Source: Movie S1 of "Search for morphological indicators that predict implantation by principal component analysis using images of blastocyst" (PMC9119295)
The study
The authors take images of human blastocysts from IVF patients, recorded just before freezing or transfer, and run principal component analysis on pixel brightness. They ask whether the images hold morphological information beyond the Gardner criteria (expansion, inner cell mass, trophectoderm) that relates to the hCG pregnancy test after transfer.

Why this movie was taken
The authors went back to the clinic's time-lapse recordings to see how embryos had developed before reaching the blastocyst image used in the analysis. This is one typical example: a single human embryo in culture, apparently filmed in a zygote observation system (CCM-iBIS NEXT), the system named for the study's blastocyst images. It is a single greyscale panel, with no fluorescent marker or experimental treatment described. No clock or scale bar is visible in the two frames checked, and the frame interval, total duration and pixel size are not stated.

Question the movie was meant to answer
How do the embryo's appearance and contents change during its development in culture, and when do any notable features appear?

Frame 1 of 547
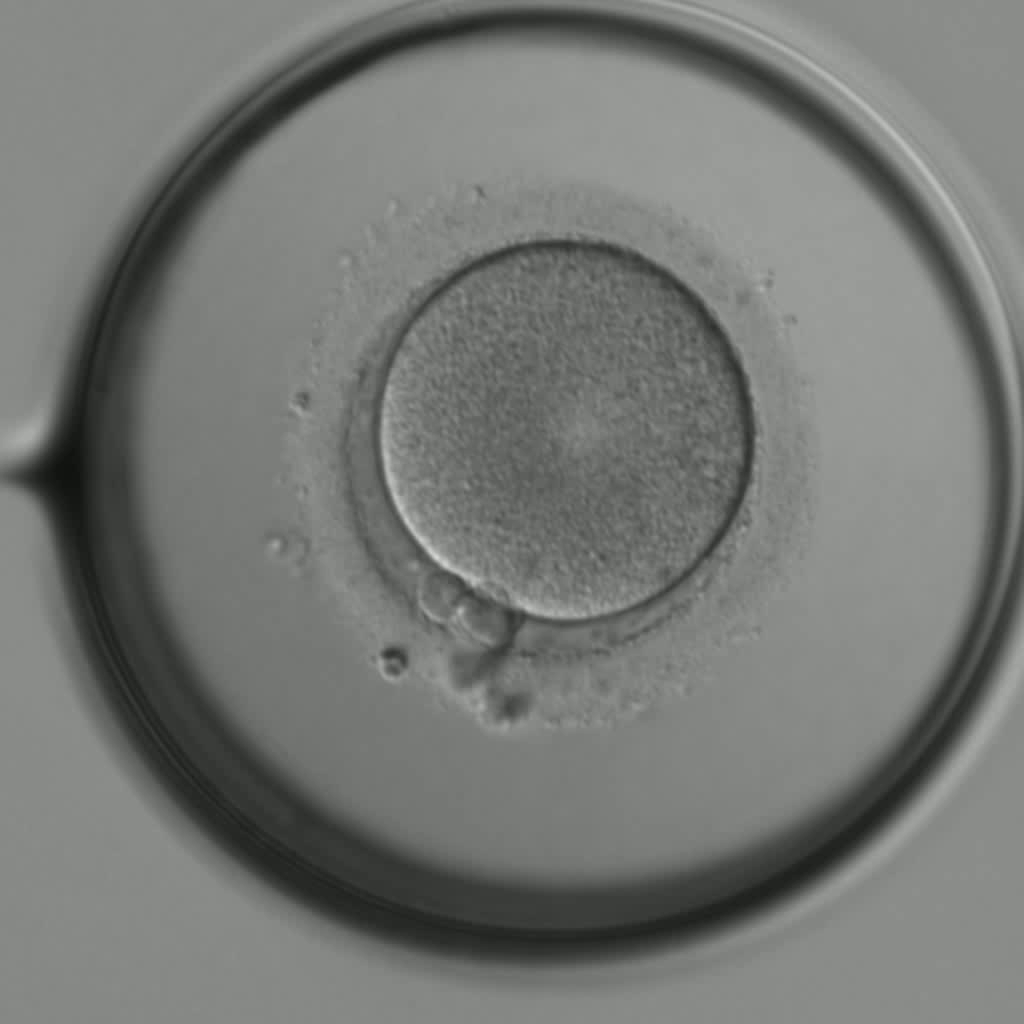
This is a human embryo at its one-cell stage, living on stores the egg laid down: maternal mRNA, proteins and mitochondria, which give the cytoplasm its fine, even grain. The zona pellucida, a thick glycoprotein coat, surrounds the cell, and a few small bits, probably remnants of cumulus cells, cling to its outside. Between coat and cell lies the perivitelline space, where two or more small rounded bodies sit against the egg surface. They are probably polar bodies, the discarded chromosome sets of meiosis; two would mean that sperm entry had triggered completion of meiosis II, but a fragmented first polar body could look similar.

Normally, maternal and paternal pronuclei form, meet near the centre and break down before the first mitosis. Cleavage then divides the cytoplasm without growth, the embryonic genome takes over at about the four- to eight-cell stage, and the cells compact and pump fluid to build a blastocyst with inner cell mass and trophectoderm. The movie asks when notable features arise along this path.

For now the cell is round, intact and undivided. No pronuclear outline or nucleoli are distinct, so the zygote is probably either not yet at the pronuclear stage or already past pronuclear breakdown and in mitosis; one frame in one focal plane cannot say which. A faint brighter patch near the cell's centre could be the spindle region, but light refracted by the well floor beneath it would look the same.

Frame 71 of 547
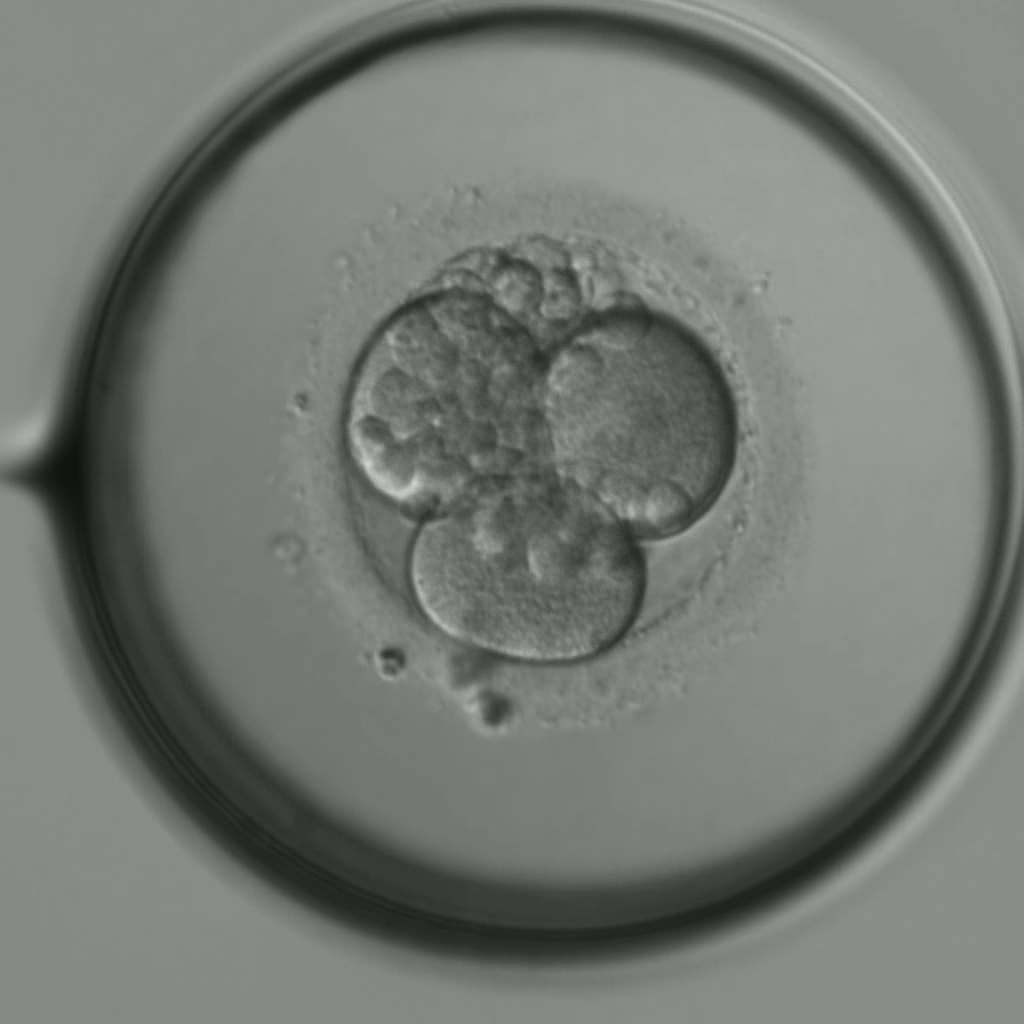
The embryo has gone through its first two cleavages, splitting the egg's cytoplasm without growing. A furrow already indented the zygote at frame 3 and two separate cells stood by about frame 9, so the zygote was in mitosis when filming began and its pronuclei had already broken down. The two cells rested until frame 46. One was split by a cleft at frame 48 and the other at about frames 50 to 52, nearly together, as expected of sisters. Three large blastomeres now show; a fourth lies largely hidden, its outline showing behind one of them at frames 54 to 56.

The dividing cells also shed small, rounded fragments: a cluster appeared beside the first furrow by frames 4 to 6, and a smaller group in the second-round cleft at frames 49 and 50. These are probably cytoplasmic blebs pinched off when the contracting actomyosin cortex became unstable, usually without a nucleus. As the blastomeres rearranged at frames 50 to 54, the main cluster ended up between two of them and the zona. The rounded bodies seen within cell outlines are likely fragments above or below, though vacuoles are possible.

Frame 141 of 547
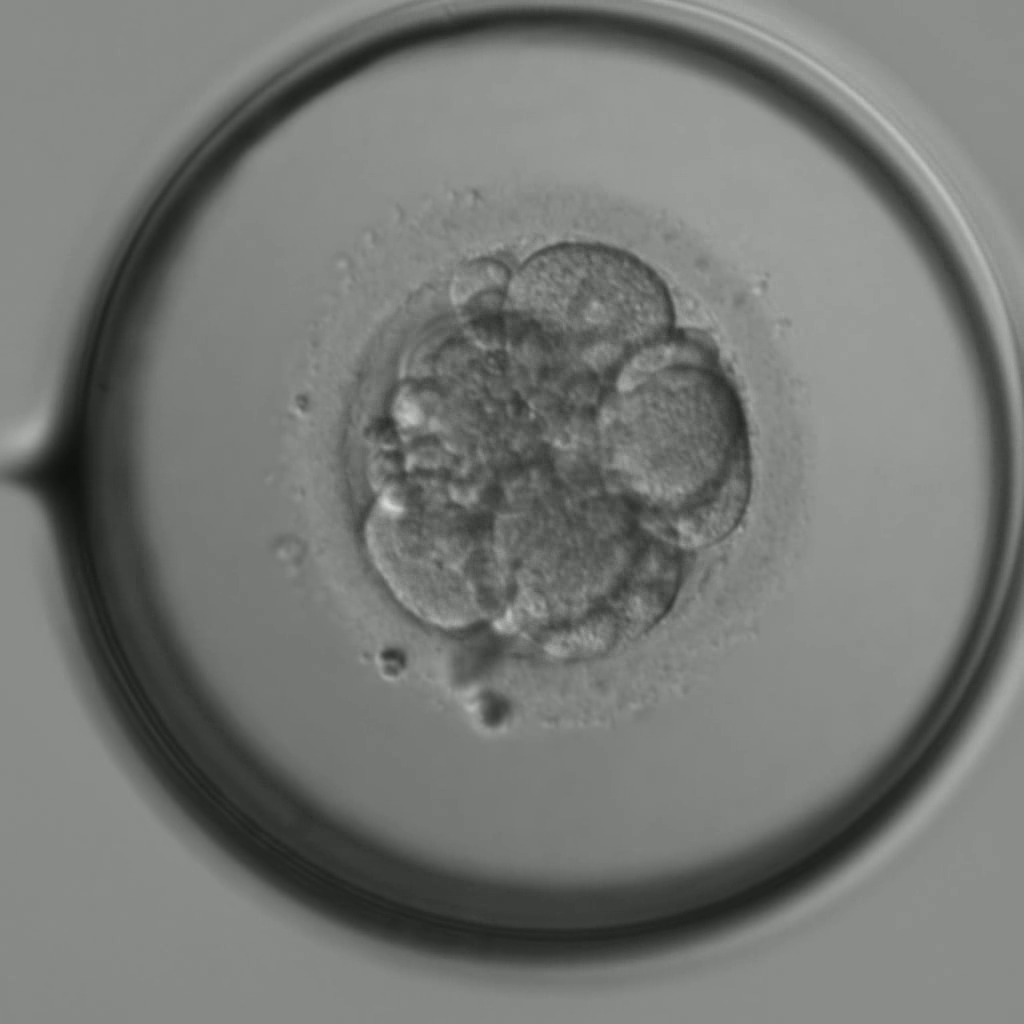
The embryo has completed a long interphase and then gone through its third round of divisions, which reached all of its visible blastomeres. They kept their size and place through frame 126, most likely replicating DNA and preparing for mitosis. This rest lasted about 75 frames, nearly twice the two-cell rest. In other human embryos the matching steps, from two to three and from three to five cells, took about 10 and 12 hours (PMC7365527), so this cycle was relatively slow here.

The divisions were staggered but close together, as expected of sister cells whose cycles drift slightly apart. One cell was cleft at frames 127 to 129. The overlapping pair beside it followed at frames 131 to 134, when their outlines separated and deep clefts appeared; this confirms the largely hidden fourth blastomere. The most granular cell kept its outline until frame 135 and was replaced by smaller cells by about frame 139. At least five cells can be traced at frame 141 and others overlap, so the embryo is probably at or close to eight cells.

Small bodies appeared in the new cleft at frame 129, supporting the idea that the dividing cortex sheds cytoplasm. The daughters also rearranged: one now occupies the former fragment cluster's site, and fragments lie along another side and between cells. The cells remain rounded and distinct, with no clear compaction.

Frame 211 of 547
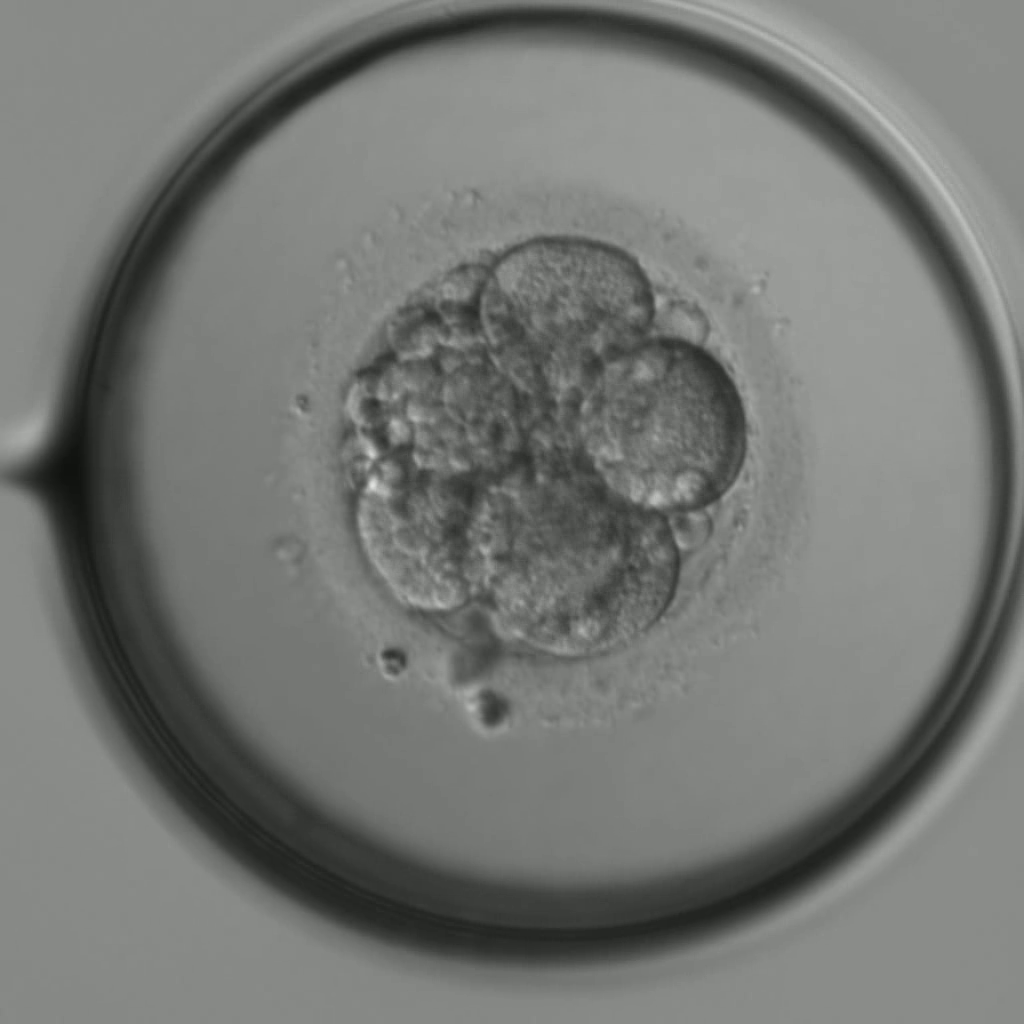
The embryo settled quickly after its divisions, then entered another long interphase. By frame 153 the blastomeres had shifted against one another: the cell that overlapped another outline at frame 141 now stands as one rounded profile, with small fragments on either side. That may be a sister sliding deeper or the cortex relaxing after cytokinesis. From then on, no new cleft appears and the main cells hold their places.

The embryo is probably replicating DNA and relying increasingly on its own genome, which in human embryos is broadly activated around this stage, though nothing here reports transcription. Cytoplasm grows slightly coarser in the round cell on the fragment-poor side, while most others show no steady trend. Small bright bodies lie along that cell's edge from about frame 150 and stand out more clearly by frame 211; these could be vacuoles, clustered organelles or overlying fragments. The fragment-rich side remains crowded, with no clear clearance.

Only about five large outlines can be traced in this plane; the remaining cells of a roughly eight-cell embryo probably lie above or below. Visible boundaries stay rounded and separate, showing that E-cadherin-dependent compaction has not visibly begun.

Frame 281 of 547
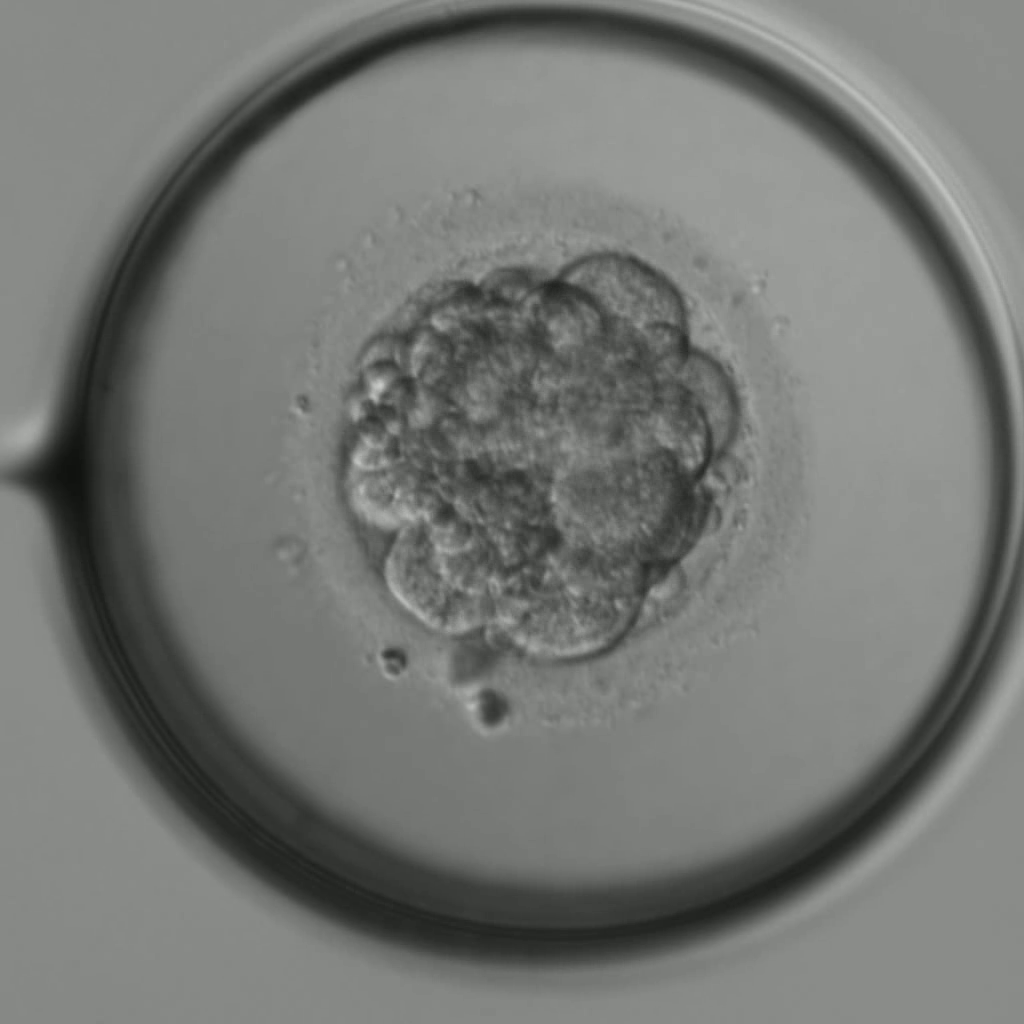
The embryo has left its long interphase and gone through another staggered wave of cleavage, again dividing its cytoplasm without growing. The blastomeres barely changed through frame 224. From frame 226 the large cell beside the dark debris changed shape, and by frame 234 two overlapping, smaller profiles had replaced it. More small outlines appeared on the fragment-rich side at frames 236 to 252. The big round cell on the fragment-poor side divided later: it rounded up at frames 262 to 265, as cells do on entering mitosis, and split into two at frames 267 and 268. The second contour beside it at frames 246 to 258 was therefore more probably a neighbour behind it than its own daughter. The bodies near its edge had faded by frame 234, making stable vacuoles less likely than shifting organelles or fragments.

By frame 281 cells overlap too much to count. Borders in the interior have blurred while the outer cells still bulge. This may be the first E-cadherin-driven tightening of contacts, with cortical tension flattening cells together, but stacking of smaller cells could look the same. Fragments remain mostly at the periphery, and no cavity is visible.

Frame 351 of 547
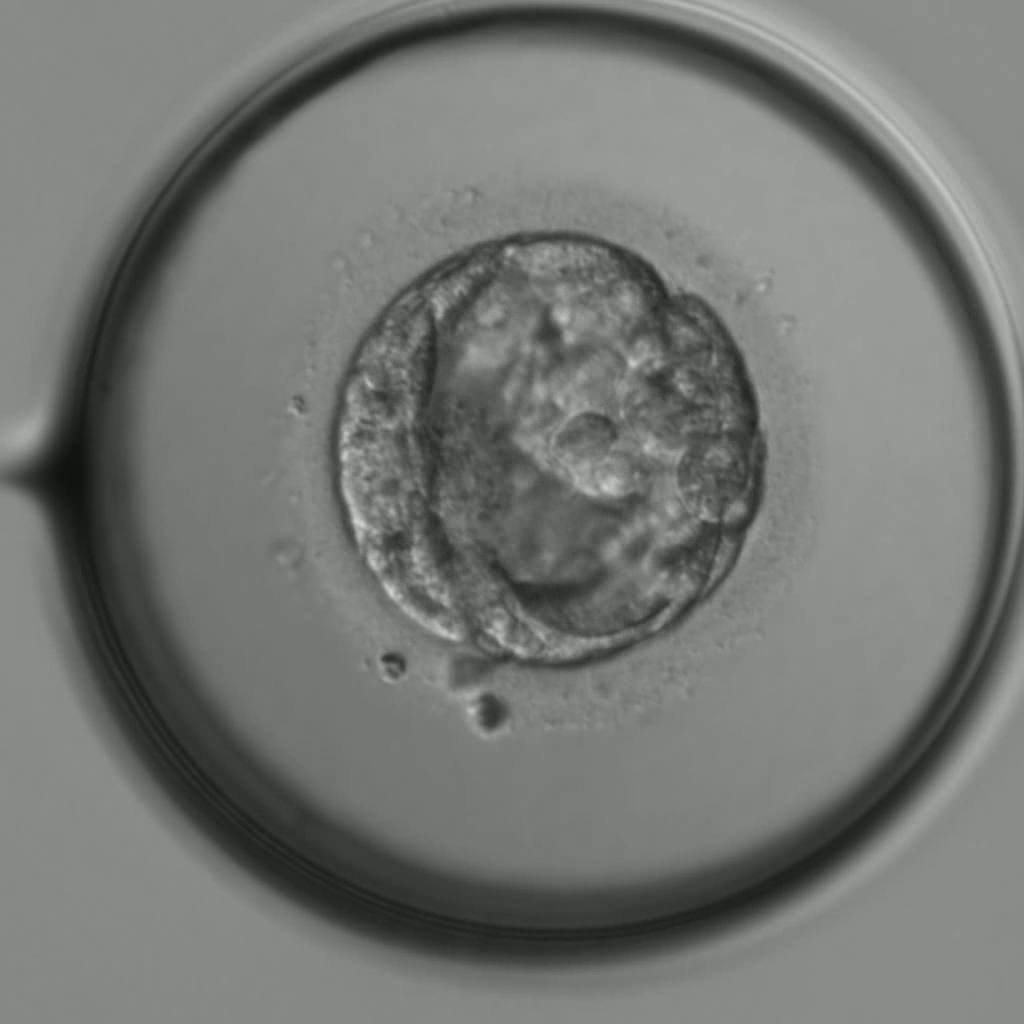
The embryo has compacted and become a blastocyst. Between frames 283 and 295 blastomere borders dissolved into a broad, smooth mass, supporting the earlier hint of E-cadherin-driven tightening. Compaction was only partial: fragments and at least one rounded cell stayed outside it. In another study, about half of 281 human morulae left out or expelled cells (PMC9883889). Smaller rounded outlines returned at frames 311 to 316, perhaps because cells were dividing or loosening contacts.

Clear spaces opened inside at about frames 322 to 326 and formed a large blastocoel by frame 339. Known from mammalian blastocysts, Na⁺/K⁺-ATPase in outer cells pumps sodium inward, water follows, and tight junctions hold the fluid. The embryo's diameter grew by about 6% from frame 330 to 351 without any collapse. Pressure probably flattened the outer cells into trophectoderm, which now nearly fills the perivitelline space; the zona has not visibly stretched much.

On the fragment-rich side two layers showed at frames 336 to 345: a lobed outer layer, probably the fragments and excluded cells, and a smoother sheet lining the cavity. By frame 351 they formed one granular crescent. Fine threads crossed the cavity at frames 337 and 338. The clump with rounded bodies that now projects into it from the opposite side may be inner cell mass, but out-of-focus trophectoderm could look similar.

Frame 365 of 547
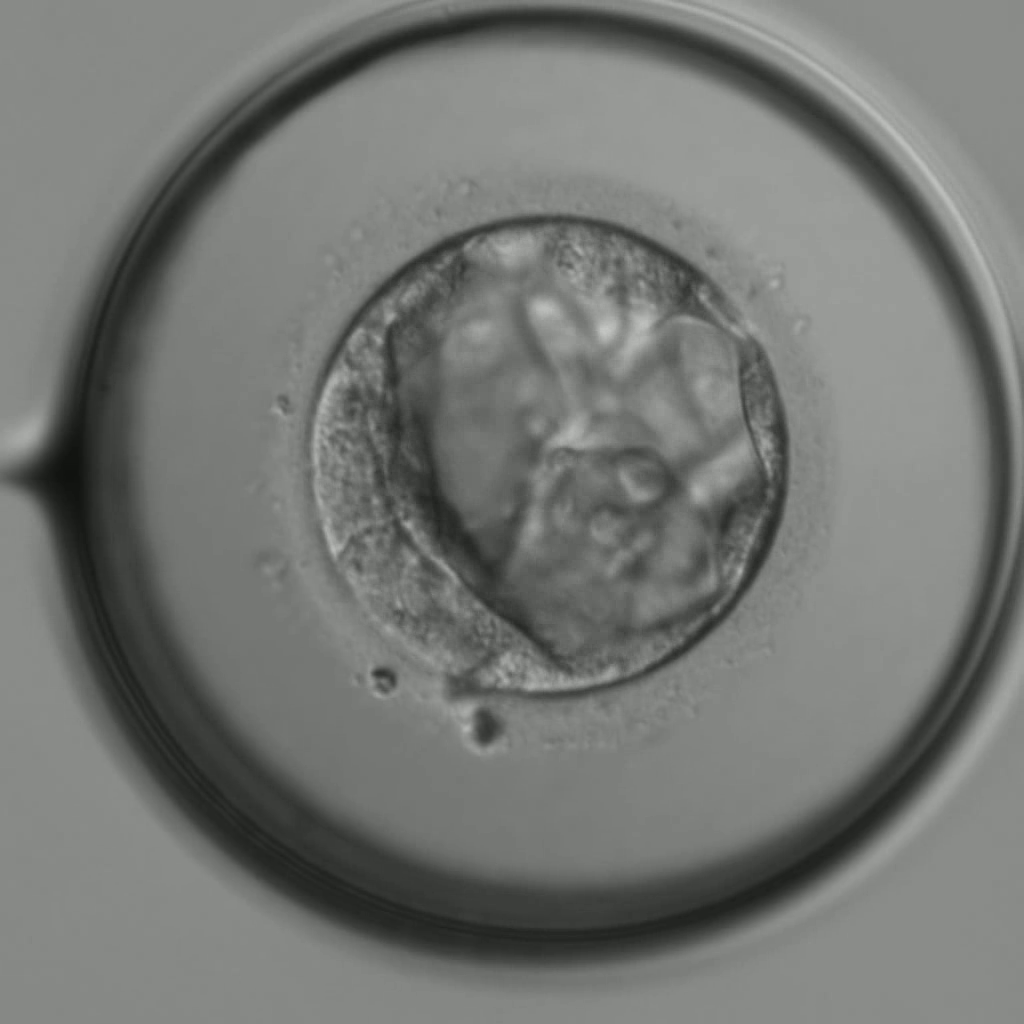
The blastocyst is expanding as fluid keeps entering the blastocoel. Its diameter grows by about a tenth, roughly a third more volume if it is near spherical. The notch in its outer contour smooths out by frame 358, and the trophectoderm now presses all round against the zona. Debris on the coat moves outward less than the embryo's edge does, so the zona is being both stretched and thinned.

Trophectoderm opposite the crescent is drawn into thin sheets between lens-shaped thickenings, probably around nuclei, as expected of a sealed epithelium under pressure. The crescent bulges into the cavity at frames 353–356, then flattens into a smooth lining. A faint border crosses it from about frame 363, suggesting that it holds intact cells rather than fragments alone; excluded cells pressed flat, thick trophectoderm and inner cell mass all remain possible.

The clump with rounded bodies persists inside the cavity, where one or two bodies are distinct at frames 353 to 358. Strands from it toward the wall show from about frame 357 and sharpen, with the clump itself, from frame 360. It may be inner cell mass with cytoplasmic bridges, but folded trophectoderm or trapped fragments remain possible.

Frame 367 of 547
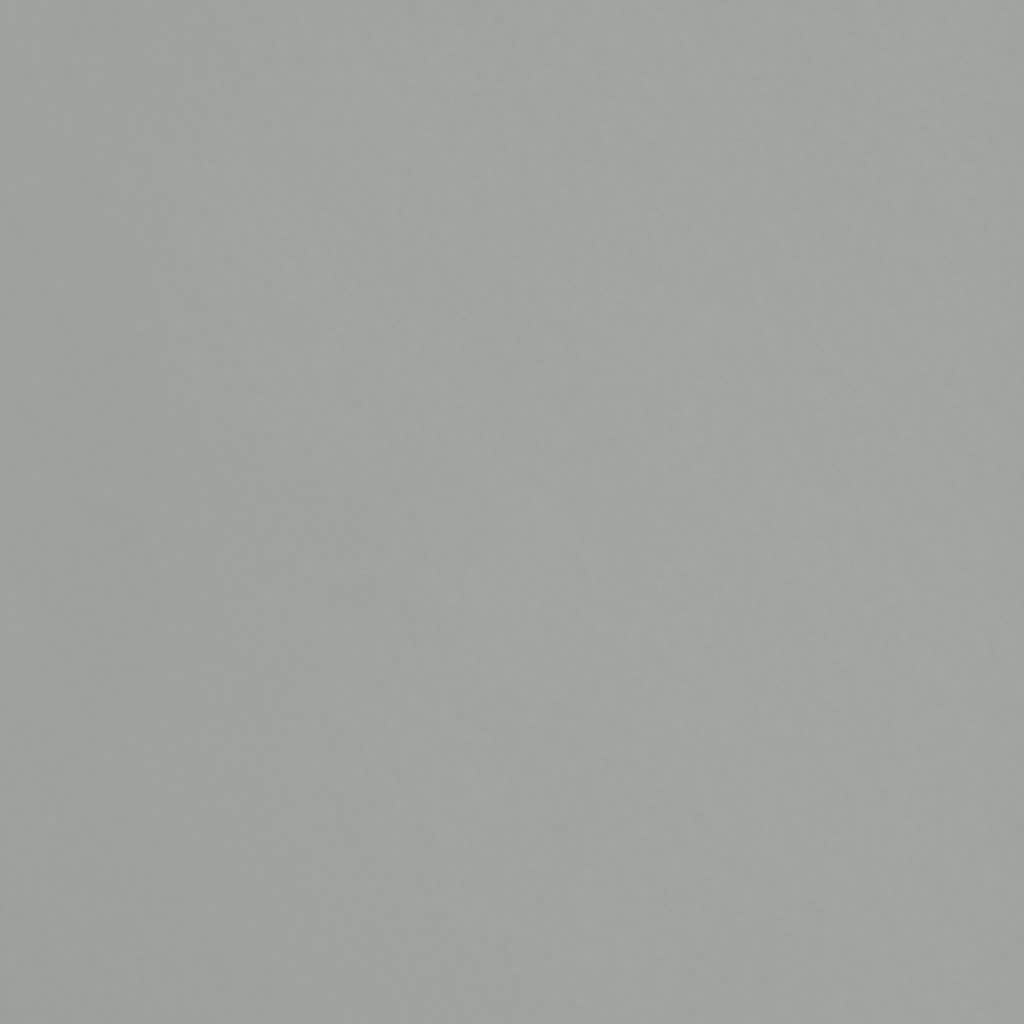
The embryo was still an intact, expanded blastocyst in its last visible frame, 366. The trophectoderm was sealed against the zona, the blastocoel stayed open and the diameter was essentially unchanged from frame 365. The cell border within the crescent persisted, which supports reading it as intact cells. Inside the cavity, the clump with rounded bodies and its strands toward the wall remained, with small shifts in detail that could be slight cell movement or focus. Its identity as inner cell mass stays unproven.

At frame 367 the embryo and the culture well both vanish between consecutive frames, so this is not collapse, hatching or degeneration, any of which would leave the well and the zona or cell remains behind. The dish was probably taken out of the viewing path, perhaps for freezing or transfer, although a stage shift or focus loss cannot be excluded. This blank frame says nothing about the embryo's later state.

